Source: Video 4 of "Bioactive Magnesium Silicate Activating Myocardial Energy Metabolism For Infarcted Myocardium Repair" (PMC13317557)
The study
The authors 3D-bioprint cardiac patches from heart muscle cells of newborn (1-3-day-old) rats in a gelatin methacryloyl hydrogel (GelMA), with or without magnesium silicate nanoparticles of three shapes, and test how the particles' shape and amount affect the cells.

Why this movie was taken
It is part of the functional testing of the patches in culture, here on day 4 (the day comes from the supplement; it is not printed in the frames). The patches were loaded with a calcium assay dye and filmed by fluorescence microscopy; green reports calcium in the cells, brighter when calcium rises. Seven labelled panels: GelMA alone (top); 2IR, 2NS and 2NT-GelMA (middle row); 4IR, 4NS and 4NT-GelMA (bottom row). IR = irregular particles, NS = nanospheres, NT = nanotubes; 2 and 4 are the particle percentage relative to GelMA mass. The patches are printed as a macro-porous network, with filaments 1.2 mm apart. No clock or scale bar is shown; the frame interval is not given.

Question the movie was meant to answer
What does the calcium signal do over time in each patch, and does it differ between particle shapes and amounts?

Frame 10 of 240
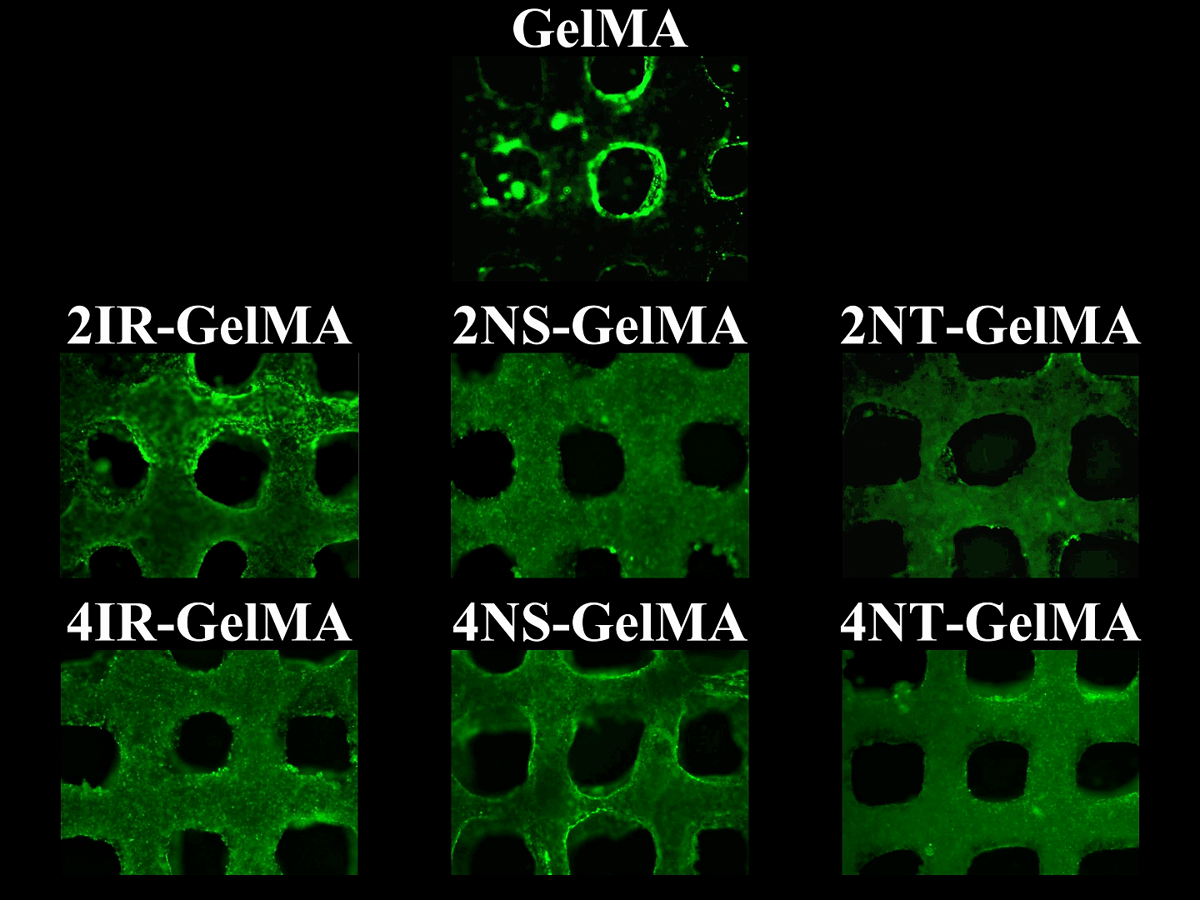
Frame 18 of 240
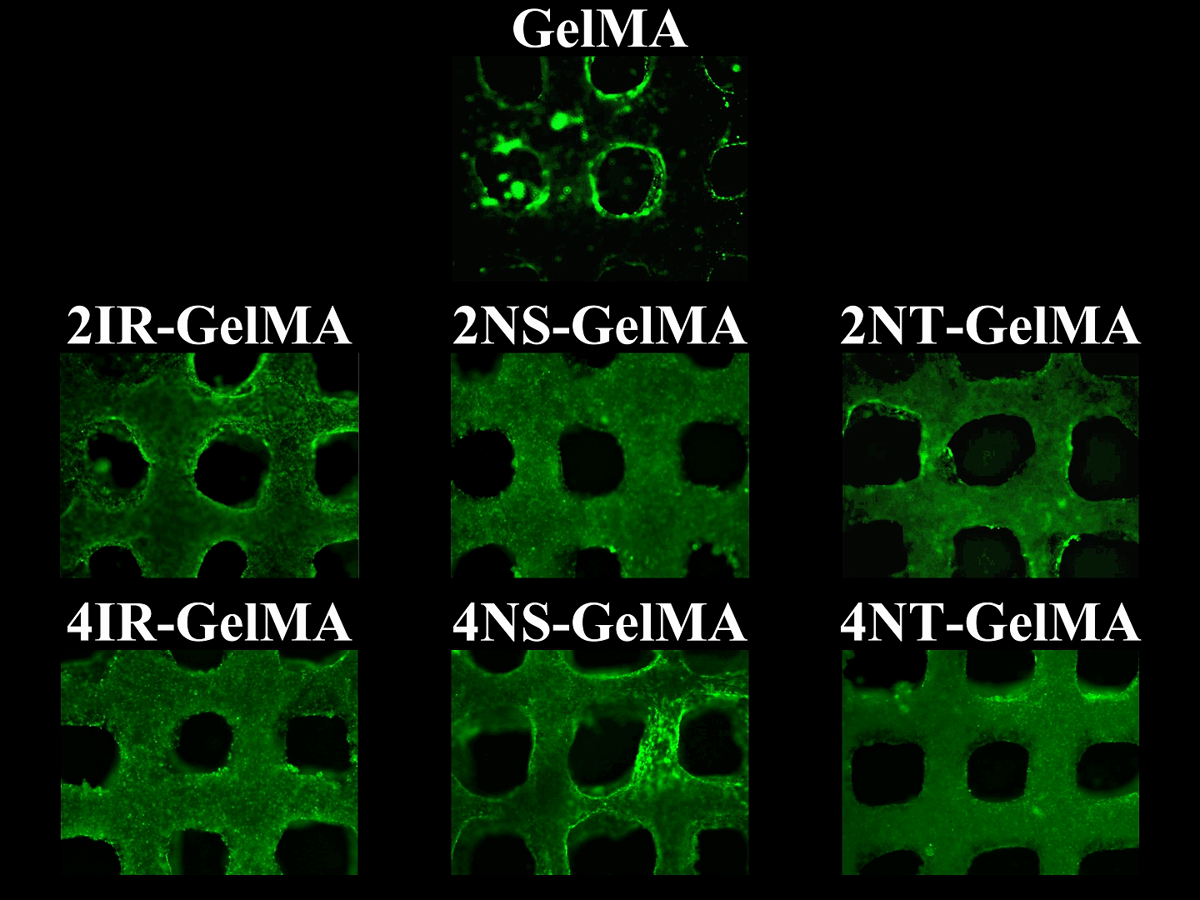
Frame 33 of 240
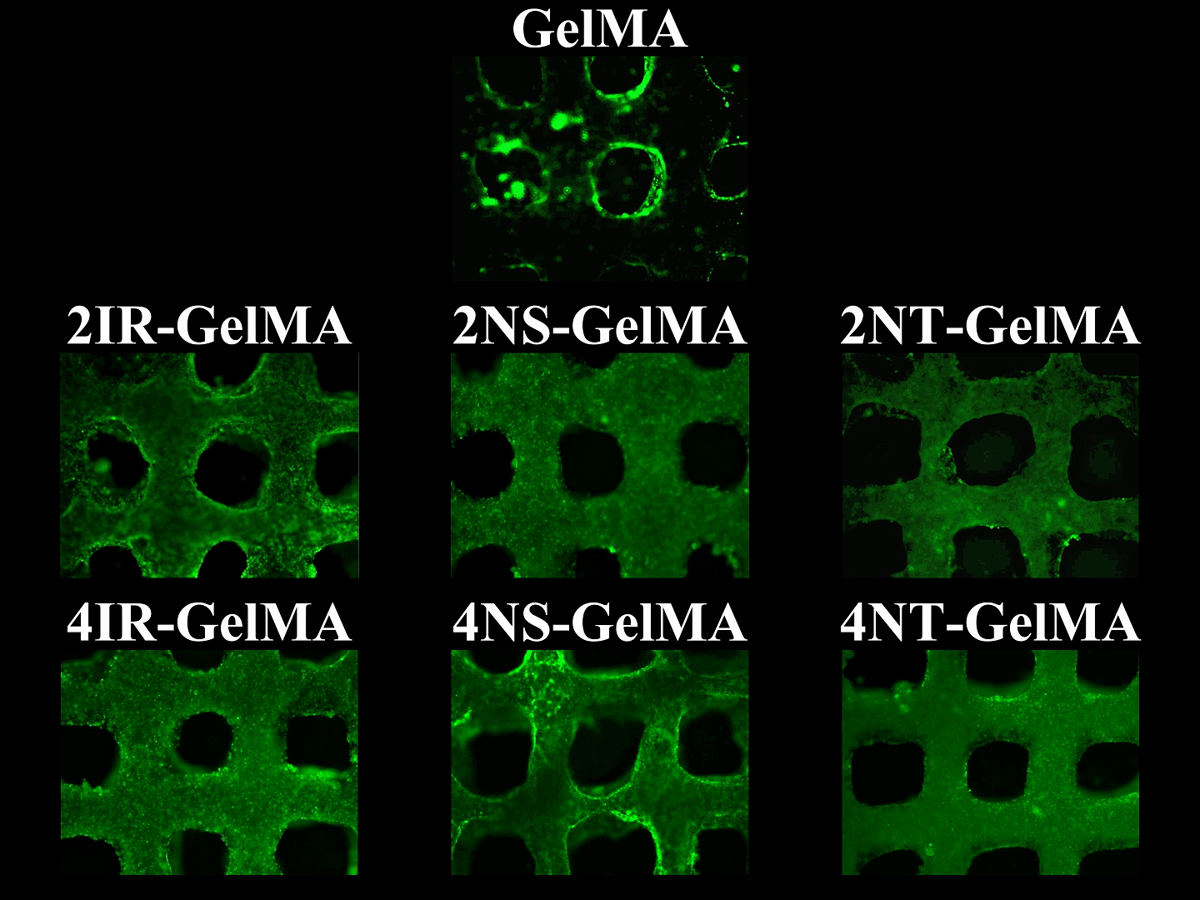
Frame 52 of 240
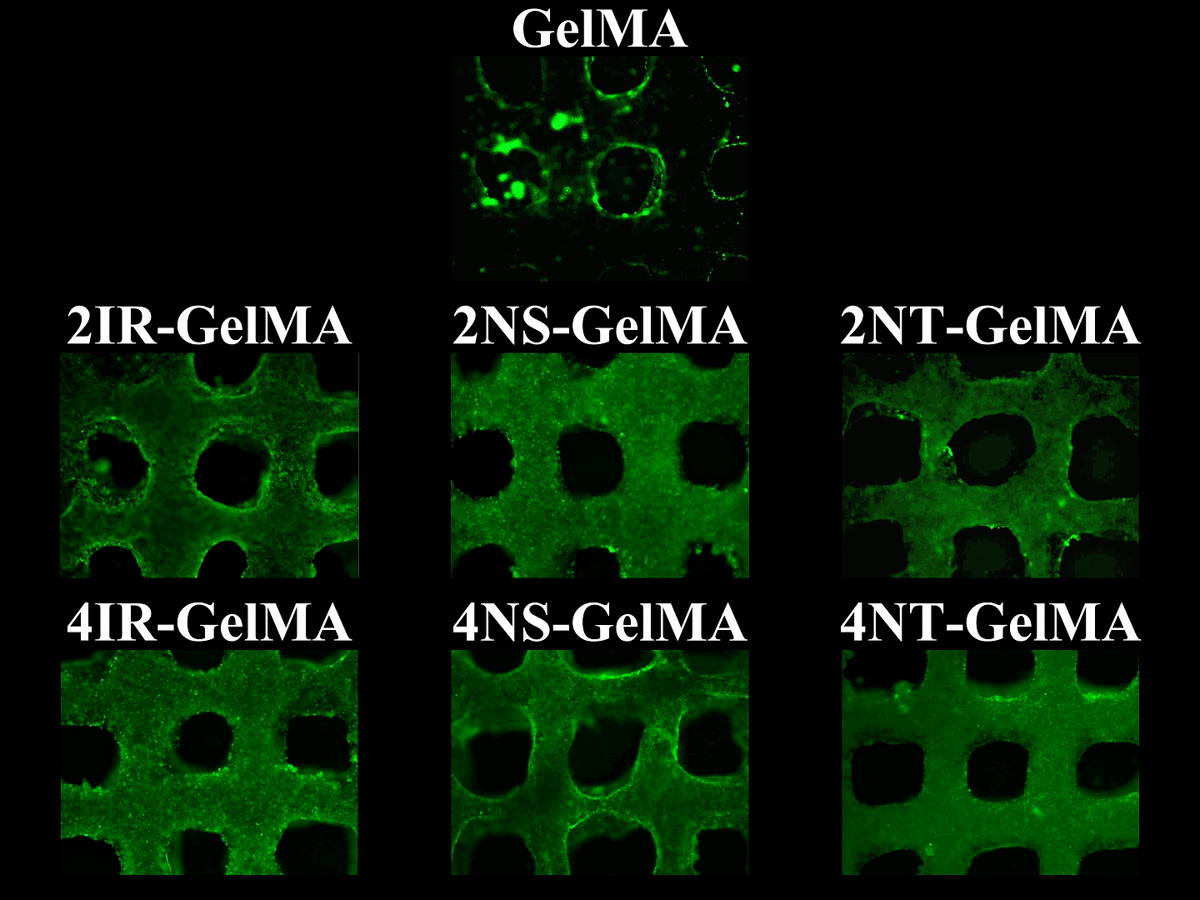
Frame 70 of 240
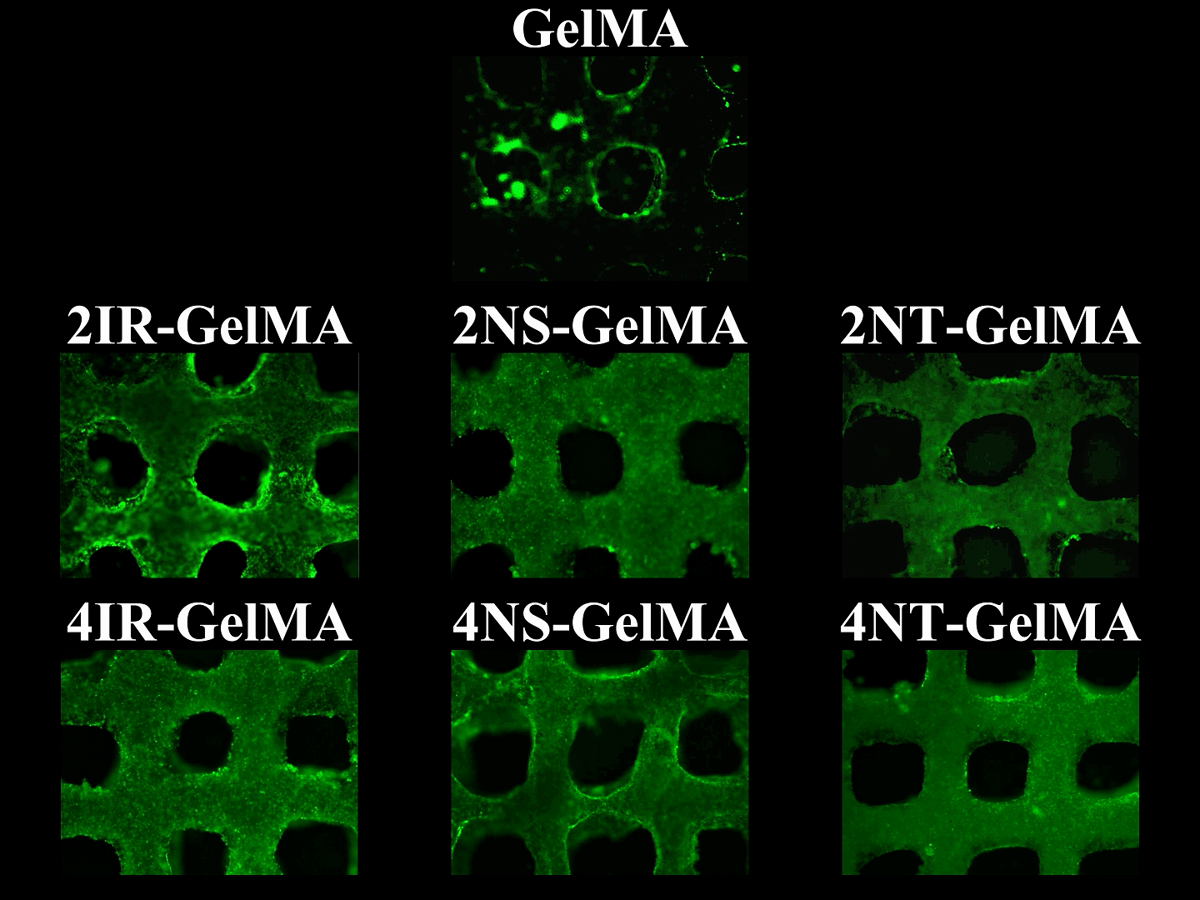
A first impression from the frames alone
Propagation between neighbouring pores takes as long as a calcium transient itself. Seen: in GelMA alone the central rim is already declining when the pore above peaks (103 to 110, 164 to 171), and in 4NS a strut fades as the next lights (206-219). So the lag across roughly one lattice spacing (1.2 mm by the background) is comparable to the transient's duration. This ratio needs no clock. Known: neonatal rat heart transients typically last a fraction of a second, and well-coupled monolayers conduct at tens of centimetres per second, so such a lag would normally be a tiny part of the transient. Inference: if these are transients of ordinary duration, conduction is very much slower than in a good monolayer, through sparse coupling, fibroblast bridges or tortuous paths; or the signal is partly a slow intercellular calcium wave; or separate sites fire with similar timing. An unknown exposure or dropped frames could create an apparent delay by aliasing.

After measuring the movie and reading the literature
Slow calcium relay between pores in young patches
In one four-day-old printed heart-cell patch, calcium took on average about three-quarters of a beat's half-height duration to pass from one pore rim to the next (5 of 5 beats), but only 4 of the 11 day-4 panels measured were comparably slow.

The tests that would settle the cause, voltage imaging and channel or gap-junction block, cannot be run on this movie. What follows separates what is seen from what is inferred.

In the plain GelMA patch at day 4, bright cells line the pore rims. The upper rim follows the centre rim in 5 of 5 beats, by a median 7.3 frames against a centre half-height duration of 9.8. The ratio is 0.72, and reaches 1 in 1 of 5 beats. In the 3 complete, well-separated beats the rims fire in the same order, lower-left to upper-left. The relay is not perfect: 1 of 6 lower-left events is not followed by the centre, and 1 of 5 top-rim beats has no clear upper-left successor.

In 4NS, activation descends the left strut in 7 of 7 beats. The reader's strut-to-strut relay is not confirmed: at 206-219 only the left strut and bridge light, and just 3 of 7 left-strut beats have a near-simultaneous or later right-strut onset. The observation is therefore partly confirmed.

Display artefact is unlikely for these two panels. Decay per displayed frame is similar early and late, and fixed lags are far commoner than after random time shifts: 0.64 against 0.04 in GelMA, 0.25 against 0.03 in 4NS.

The finding does not extend to all young patches. A coupled lag of at least half a duration appears in 3 of 7 day-4 panels here and 1 of 4 in Video 2, whose GelMA patch is not slow (0.12). At day 7 it appears in 1 of 11 panels, and 6 of 11 are at 0.03-0.09. Lags fall with age in 7 of 7 compositions of Videos 4 and 6 (2IR barely) but rise in two of Video 2. Each is a single patch.

The clock is inferred from matching Video 6 to Fig. 4, and the scale is uncertain by nearly twofold. Speeds come to about 1-6 mm/s, perhaps double, far below the 10-14 cm/s of neonatal monolayers (PMC6438583) and below single fibroblast bridges (PMC3123623). Weak, discontinuous electrical coupling is the likeliest cause, but a slow calcium or mechanical relay remains open. A greater delay at gaps than around rims is a weak lead, limited by image rate.

The paper reports better synchrony by day 7 but no delay or speed in what I read. Fig. S6a and S3a, the day-4 traces, could not be displayed, so the asynchrony may already be plotted. Slow conduction through sparse networks is known; the lag ratio in a printed lattice is a new case.

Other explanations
(1) Slow non-electrical calcium wave or mechanically triggered relay, about 18%: untested and not excluded. For: mm/s speed. Against: abrupt rises in a few images and beat-like repetition.
(2) Independent sites with similar timing, about 7% for the GelMA rims and 4NS left strut: against it, fixed lags and 5 of 5 and 7 of 7 order. But it is favoured for 4NS left against right strut, and for the 36-80% of pairs without fixed lag in the seven day-4 panels of Video 4.
(3) Dropped frames, aliasing or playback distortion, about 5%: early images are shown half as often, but decay per displayed frame is similar (12-16 early, 11-14 late). Most day-7 panels lack the lag. The ratio does not need the clock, but each lag spans only about 2-4 native images, so single-beat values are coarse.
(4) Saturation: up to 4-18% of pixels in the bright rims; may widen FWHM and lower the ratio, cannot make the order.

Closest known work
Nearest opened: PMC6438583 (passages). Neonatal rat monolayers diluted with non-conducting cells conduct through branching paths at 10-14 cm/s, about half that at 70% non-conducting cells, with blocks. Same: branching sparse network and slowing. Differs: 2D, stimulated, and more than ten times faster than the speeds inferred here. What is left as new: lag/duration measured between pore rims of a printed GelMA lattice at day 4.
PMC3123623 (passages): fibroblast bridges between cardiomyocytes delay by 0.7-11 ms over 120-180 um (about 1.6-23 cm/s); same idea of delay at a bridge, but here 0.2-0.3 s across about 0.25 mm.
PMC11351629 (passages): same F14201 dye mapping neonatal rat monolayers at 130 fps; no speed found in the passages.
PMC5081362, PMC10920281, PMC5299411: search openings only, not opened.
No lag/duration ratio for a printed lattice was found in ten or fewer searches.

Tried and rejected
Rejected: that all day-4 patches are this slow (4 of 11 panels); that 4NS shows a left-to-right strut relay (3 of 7 beats); that delay always falls with age. By composition the coupled ratio falls from day 4 to day 7 in 7 of 7 patches of Videos 4 and 6 (2IR only 0.14 to 0.13), but in Video 2 it rises in GelMA (0.12 to 0.23) and 6NS (0.03 to 0.76), falls in 2NS, and 4NS is not evaluable.
Methods discarded: raw nearest-event lag mixes unlinked sites. Some automatic maps failed where pixels were already above half-height. The time-shift null is weak (0.25-0.66) for fast regular day-7 panels and 0.17 for 6NS day 4. Clock check is imperfect: detected beats in Video 6 match Fig. 4 for 2NS, 2NT and GelMA, but are fewer in 2IR (4), 4NS (9) and 4NT (11).

